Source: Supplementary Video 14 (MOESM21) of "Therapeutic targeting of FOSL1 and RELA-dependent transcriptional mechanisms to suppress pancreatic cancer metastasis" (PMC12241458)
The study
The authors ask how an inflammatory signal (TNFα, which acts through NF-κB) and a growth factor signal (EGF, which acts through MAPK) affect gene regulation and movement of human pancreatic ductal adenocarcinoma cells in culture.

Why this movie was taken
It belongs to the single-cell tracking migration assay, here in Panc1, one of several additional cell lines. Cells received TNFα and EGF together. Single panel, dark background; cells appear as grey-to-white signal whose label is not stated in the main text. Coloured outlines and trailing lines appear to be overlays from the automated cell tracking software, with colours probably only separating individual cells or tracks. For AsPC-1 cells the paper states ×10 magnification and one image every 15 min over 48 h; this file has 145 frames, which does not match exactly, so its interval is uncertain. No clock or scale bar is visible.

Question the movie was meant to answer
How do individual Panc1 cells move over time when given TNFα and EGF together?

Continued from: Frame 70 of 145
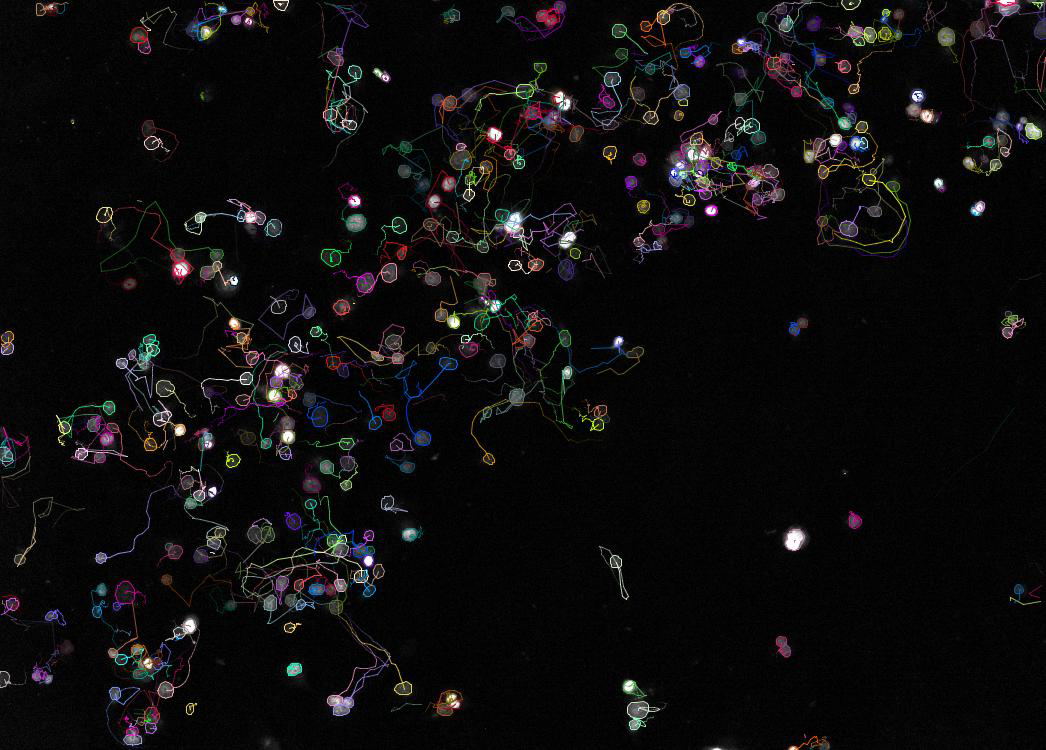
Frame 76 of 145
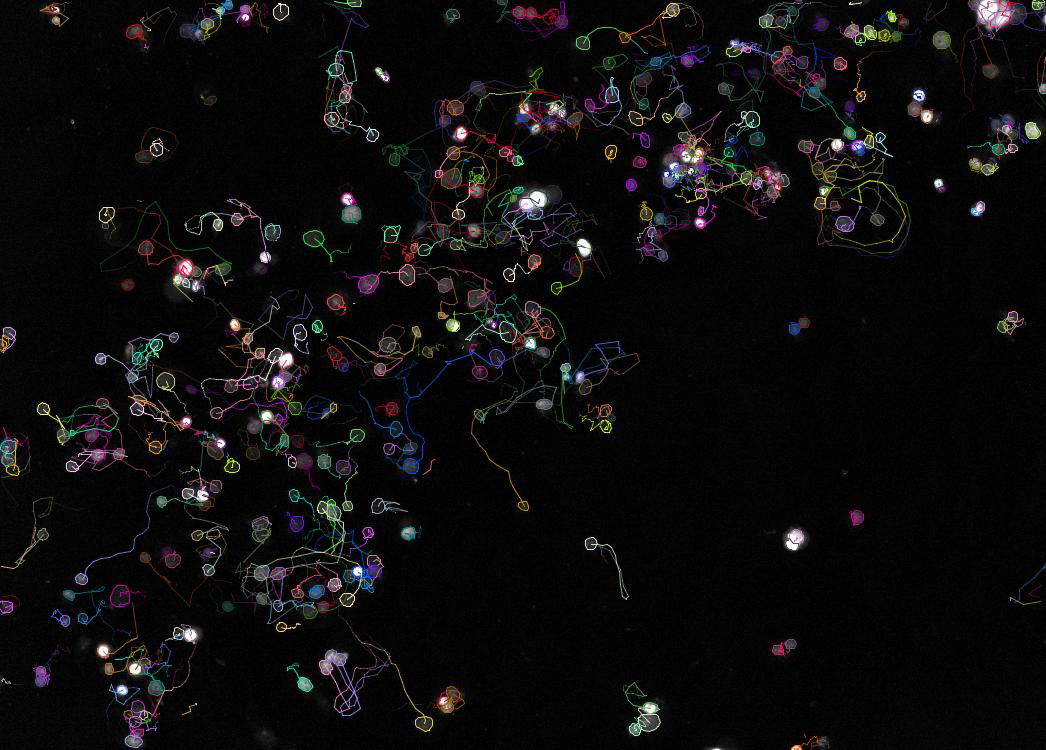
Panc1 cells can keep one polarity after leaving their neighbours, so a held heading does not require contact. The former margin cell advances in every frame, covering about five of its own small diameters into bare substrate, probably with a stable Rac-driven front. The contact-free low cell finishes its run, bends through about a right angle without reversing, and moves about another diameter. Neighbour contact is thus not needed for persistence or for a smooth turn.

Outside the lower-left island, the dimmer former follower keeps going outward alone, while the three touching nuclei turn back together in a tight reversal and run inward side by side. All three switch direction within about a frame, which suggests one shared front, as in a multinucleated cell, or very tight coupling; junctions and cytoplasm are unseen.

At the upper left, a bright compact body leaves its small cluster with a dimmer body close beside it. This fits a condensed cell carried by a live neighbour, though simple co-migration is possible. The very bright central pair shifts again, undimmed and increasingly haloed, as rounded cells above the focal plane might be.

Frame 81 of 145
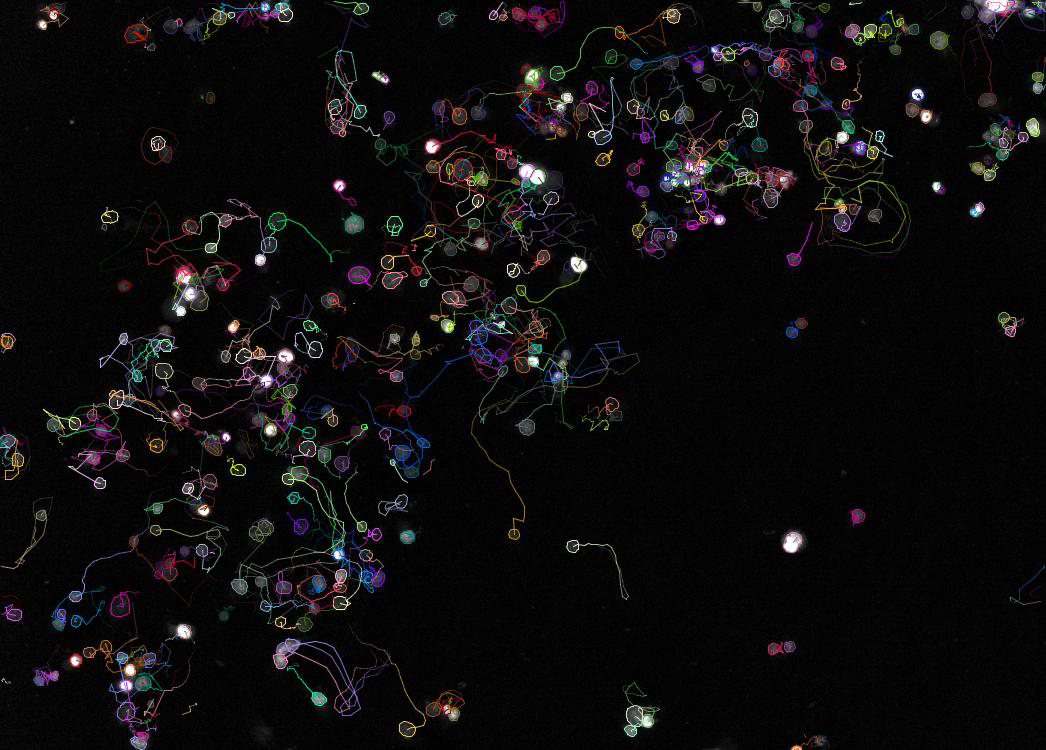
Panc1 cells that had just become persistent are losing that polarity, so holding a front seems to be a temporary state. The cell crawling into bare substrate below the central island slows, then swings sideways, and the contact-free low cell moves only one to two diameters farther on its new heading. Neither stall needs a neighbour.

The lone nucleus that had followed the three-nucleus block turns away after coming close to a small cluster, which may be contact-triggered repolarisation. The block itself keeps its nuclei abreast through a smooth arc, so a direction change does not pull them apart, whether they share a cytoplasm or adhere tightly.

At the upper edge of the central island, one very bright body moves outward in every frame, which favours a live, heavily labelled cell over a dead one, though carriage by a neighbour remains possible. A large dim nucleus also holds its course until it meets the upper-left group. The nucleus newly tracked below the upper-right island appears after one long straight jump, so a tracking error is possible.

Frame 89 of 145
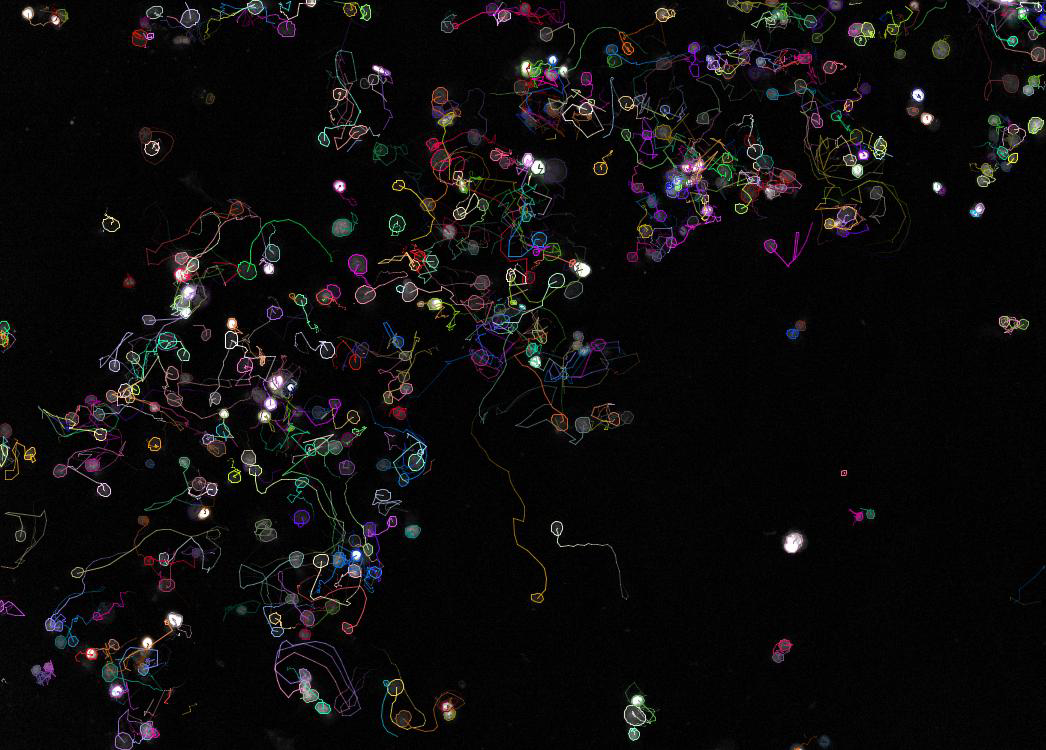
Panc1 cells in the open area are dividing and, perhaps, repelling each other. An isolated nucleus near the largest bright body condenses, splits within about two frames, and its two daughters round up into dim nuclei about a diameter apart, a third clear mitosis in sparse substrate.

The former margin cell resumes outward and nears the low lone cell, coming within about two nuclear diameters. The two then diverge, one curving farther outward and the other turning away almost at right angles. If their unlabelled edges touched, contact inhibition of locomotion could have collapsed Rac-driven protrusion there; a chance turn is equally possible from one encounter.

Beside neighbours the result differs: the large dim nucleus that reached the upper-left group curls down its flank without stopping. The three-nucleus block rounds its arc and closes in on a further bright nucleus, its own nuclei still touching.

The very bright body leaving the central island stands out less, though track changes blur its identity.

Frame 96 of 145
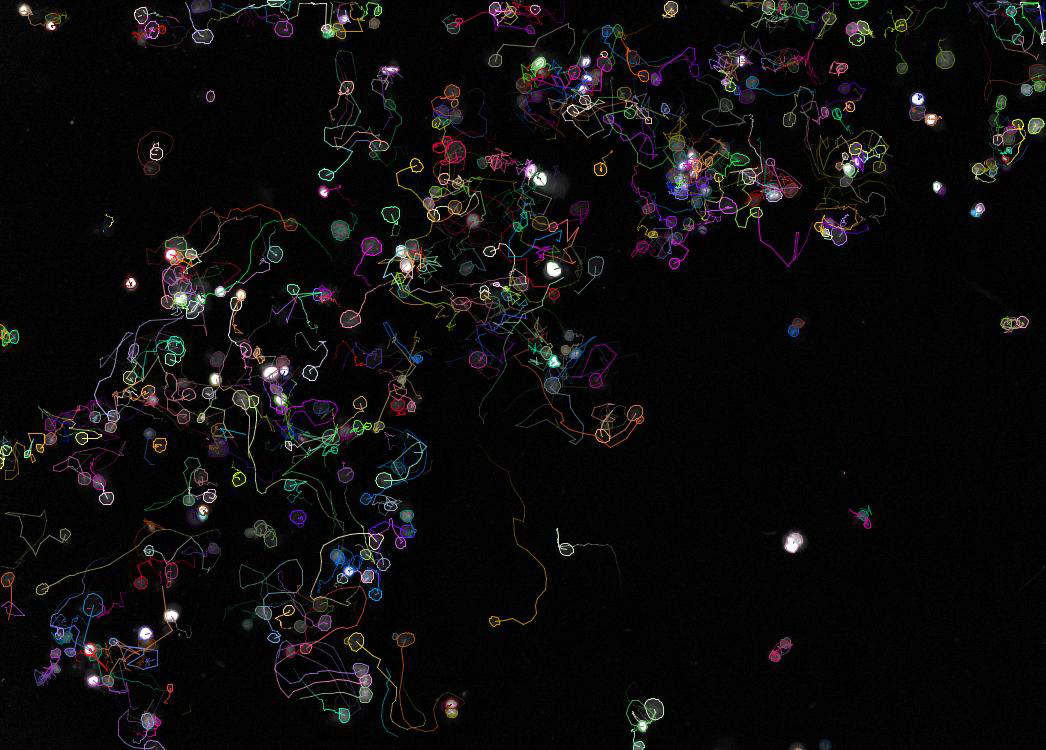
Panc1 cells keep rebuilding their fronts, and the two low open-area cells weaken my contact-inhibition reading. The low lone cell reverses, while the other swings smoothly from its outward heading toward the lower-left side. With both turning again while well separated, their earlier divergence could have been ordinary repolarisation.

Below the lower-left island, the three-nucleus block leaves its arc and moves outward again for three or four diameters, now strung in a line at right angles to its path, with the bright nucleus it had approached travelling alongside. The three stay in contact, as nuclei in one broad, crescent-shaped cell or a tight row of cells would. At the central island's lower edge, one nucleus instead slips past its companion into free space and curls back, consistent with loose contacts allowing rearrangement.

In the central island, a bright nucleus advances over successive frames, brightens further and stops beside a large dim nucleus. Its travel fits a live labelled cell or early condensation; no split is clear. The open-area sisters remain decondensed and close together.

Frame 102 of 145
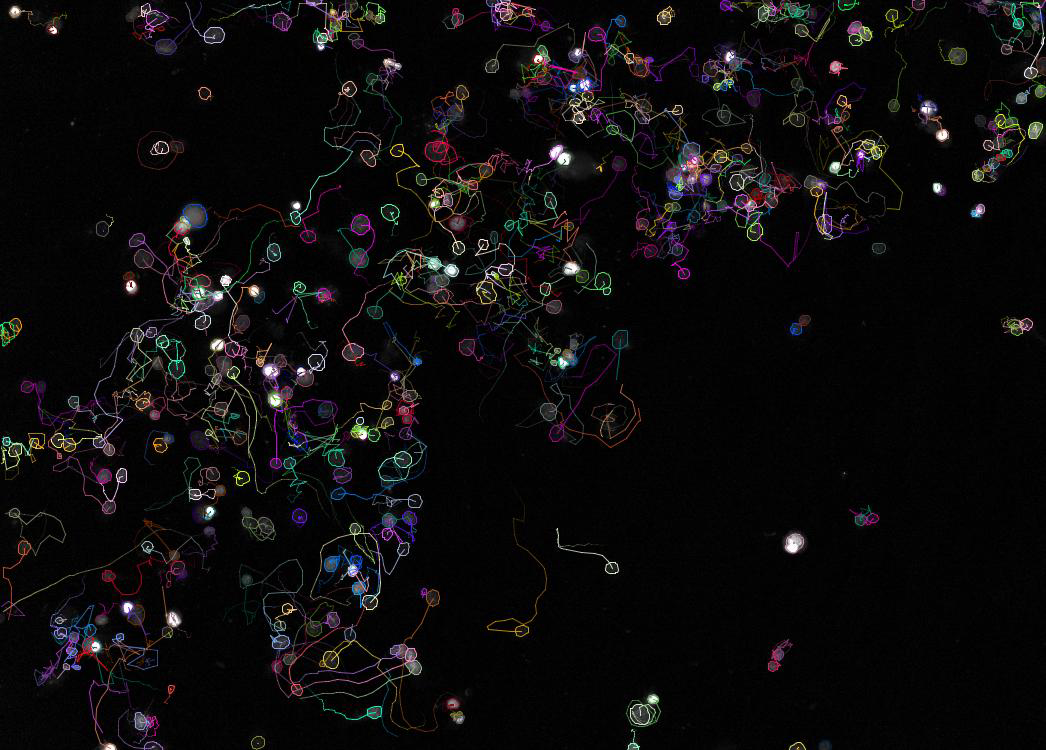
Panc1 cells that touch now move around one another as well as side by side. In the gap between the upper-left and central groups, two large dim nuclei circle their shared midpoint in small, continuous steps, completing about a third of a turn. Adhering doublets of other epithelial cells can rotate when each partner's Rac-driven front points along the other's flank; two cells simply sliding past each other would look similar.

Below the lower-left island, the three-nucleus block stays abreast for several more diameters, moving in nearly every frame, with the neighbouring bright nucleus on a separate path. Three nuclei that keep contact through a reversal, an arc and a long run look more like one multinucleated cell than neighbours that repeatedly choose the same heading, though firm adhesion is not excluded.

Without such neighbours, the low lone cell stops reversing and holds one heading for three to four diameters, while the other open-area cell makes a hairpin and turns the same way. Persistence again comes and goes without contact.

Near the rotating doublet, a bright body and a dim nucleus meet and their tracks apparently swap identities, while other isolated bright bodies stay fixed.

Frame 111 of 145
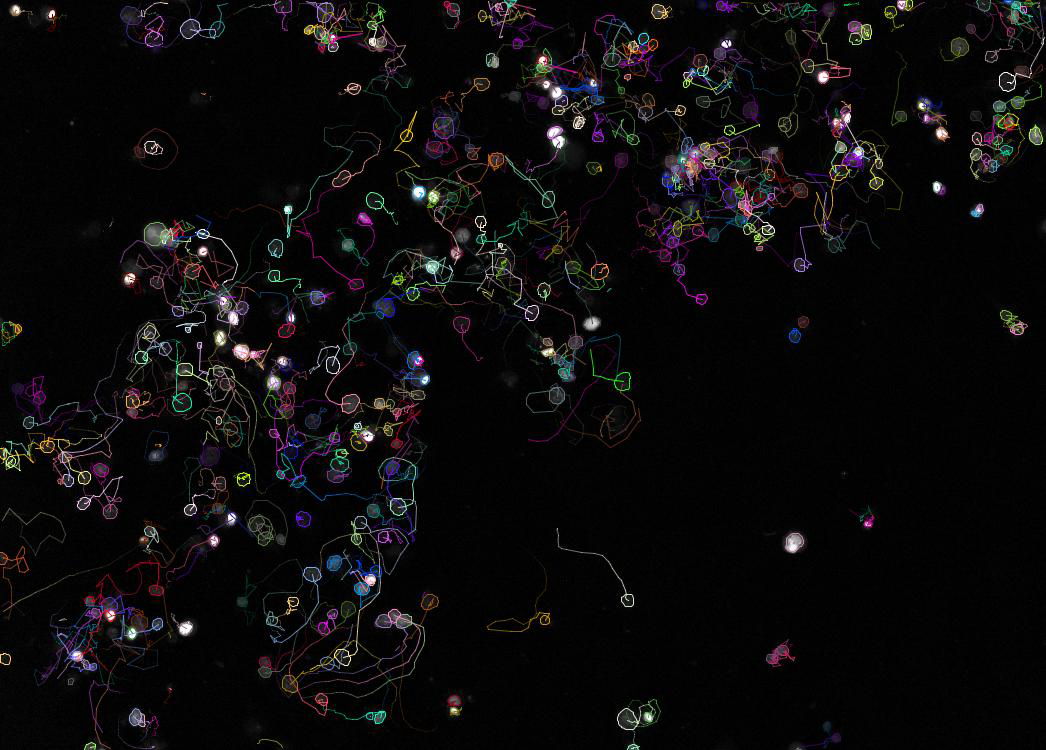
Panc1 cells stop circling when both members of the rotating doublet change state. One partner collapses within a frame into a small, bright, elongated body and stays condensed. Four frames later the other condenses into a bright plate, then reappears after about two frames as one smaller round nucleus that moves off. Both look like mitotic entry, which would withdraw their adhesions and end the rotation, but no second daughter is visible for either. The first remains condensed long enough to suggest delayed mitosis or death.

In the open area, the sisters formed around frame 87 are no longer two clear dim nuclei: one body is left there, shrinking and brightening steadily. Condensation without a split, so soon after division, fits a dying daughter better than another mitosis.

Below the lower-left island, the three-nucleus block rounds its arc back toward the island, still in contact. Another nucleus runs out of that island for several diameters. The low lone cell bends off its straight run, travels about two diameters and nearly halts; the other open-area cell also stalls and turns.

In the central-left group, one very bright body drifts steadily away while its neighbour moves out and back, paths too different for shared flow.

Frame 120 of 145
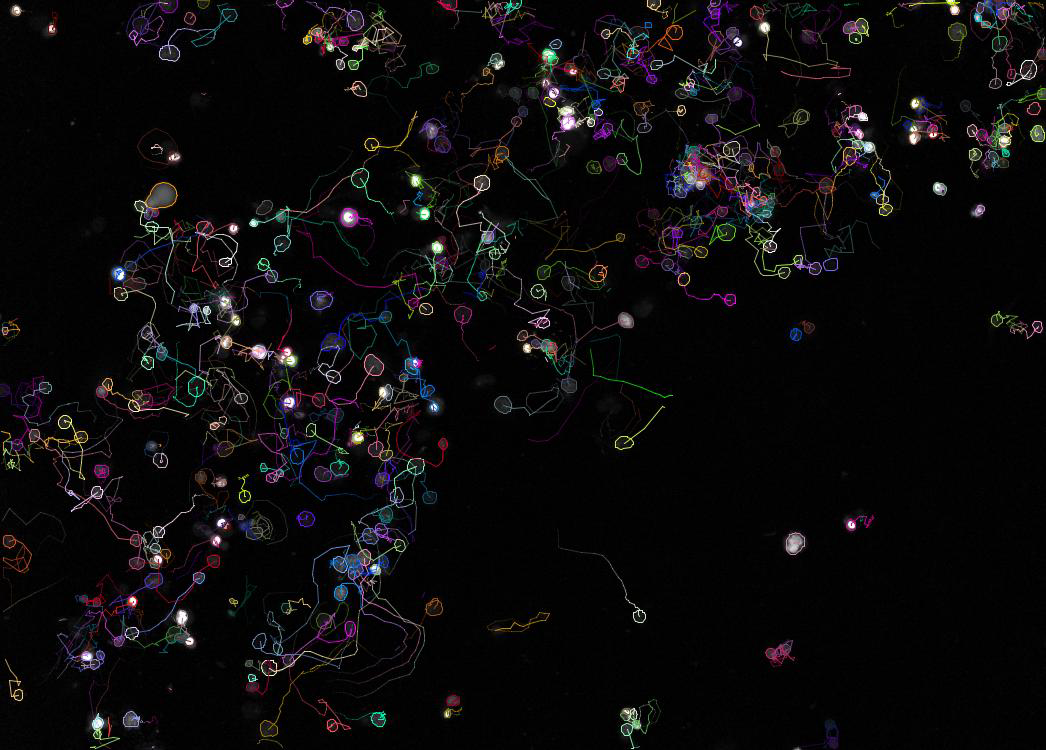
Panc1 cells are still rebuilding their fronts late in the movie. A nucleus leaving the central group runs about three diameters into open substrate, pauses, then turns back sharply and moves faster than before. The track changes at the turn, but the new one starts close by, so this is probably one cell repolarising spontaneously. Of the two low open-area cells, the lone one creeps one to two diameters, while the other, now barely brighter than background, retraces about four diameters of its old path. The three-nucleus block re-enters the lower-left island, its nuclei still touching.

At the top of the central-left group, an unusually large nucleus moves outward by about its own length and stretches into a teardrop. It may be a polyploid nucleus deformed by traction, but label filling the cell body would look similar, so a purely nuclear label is less secure.

The first condensed partner of the former doublet stays compact for about a dozen frames without anaphase, shrinks to a point, then swells into a round, uniformly bright body as a dim neighbour crawls away. The bright open-area daughter also stays compact. Failed mitosis or death fits both better than normal division.

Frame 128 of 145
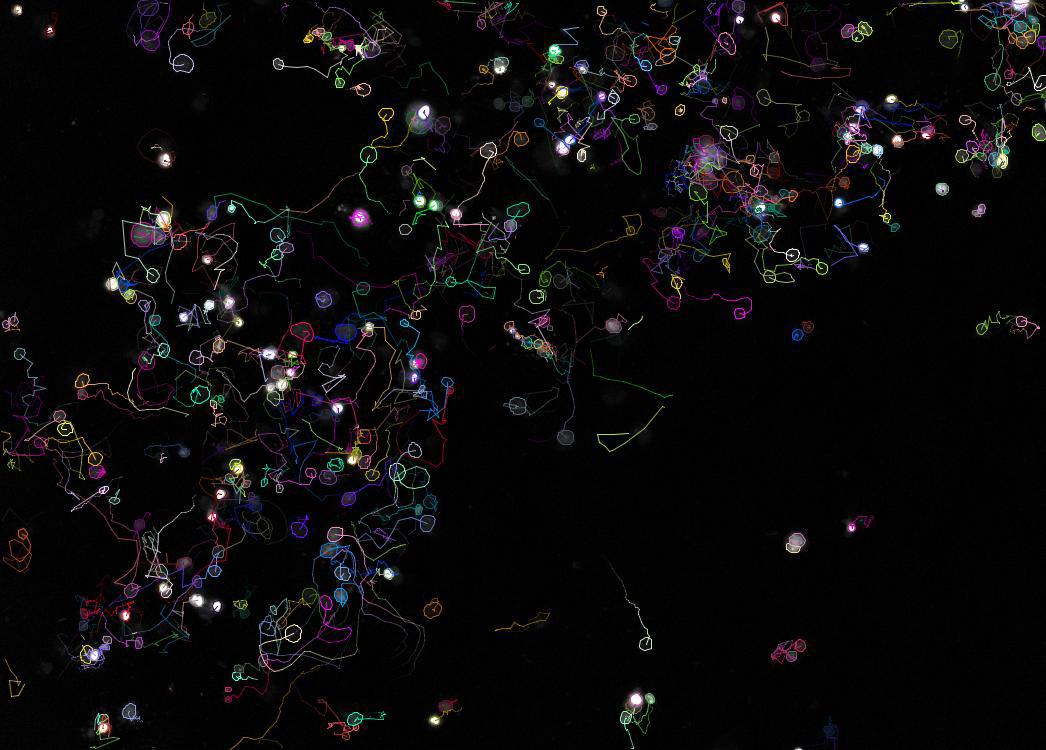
Panc1 cells are still tethered enough to their groups that an outward excursion can be undone. The unusually large nucleus that stretched away from the top of the central-left group rounds up, snaps back by more than its own length within about three frames, then sits among its neighbours. A teardrop that shortens this way suggests a cell under tension: its front adhesions probably let go while myosin contraction, and perhaps adhesion to neighbours, pulled it home. That supports traction as the cause of the stretching, but does not settle whether the label is purely nuclear.

The low lone cell speeds up again, moving about two diameters farther out before slowing, so its motility had dipped rather than been lost. The central-group nucleus that turned back keeps moving, turns again, and its track is lost.

Near the upper central group, a very bright compact body appears against a large dim one and stays bright for several frames. Condensed chromatin in mitosis or death would fit, as would a dying cell lying on a live one; no split is visible. The swollen bright body left by the former doublet also persists undivided.

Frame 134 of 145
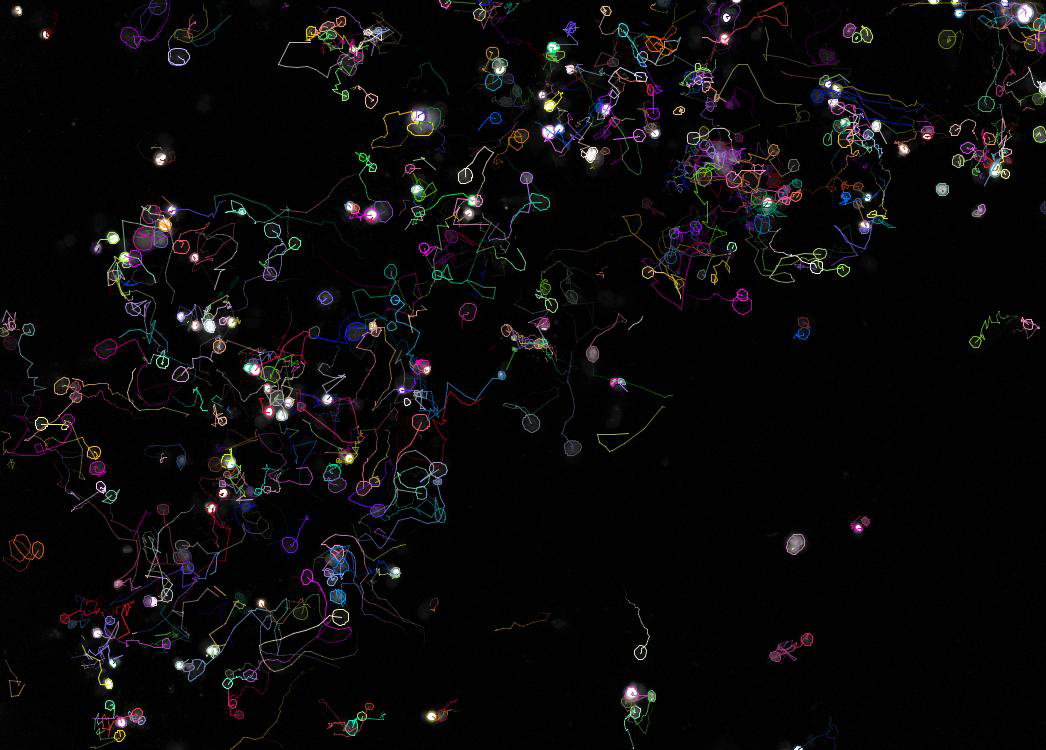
Panc1 cells are still making single exits and returns late in the movie, so motility has not run down. At the right edge of the central island, a nucleus with a smaller labelled body close beside it breaks out and crosses several diameters of bare substrate in turning steps, both parts moving on parallel paths. As it nears the middle of the gap the nucleus shrinks and brightens. A migrating cell that rounds up would look like this whether it is entering mitosis or starting to die; the small companion could be a micronucleus or a fragment, which would fit earlier chromosome damage.

Below the lower-left island, another nucleus runs steadily back inward, slowing as it nears neighbours. Rac-driven fronts probably power both trips, with contact or crowding perhaps slowing the second. The low lone cell has almost stopped again.

At the left flank of the upper-left group, a bright body and its companion move upward together and now form two well-separated bright bodies. Division is possible, but two were probably there already.

The bright body near the upper central group persists without splitting, weakening ordinary brief mitosis there.

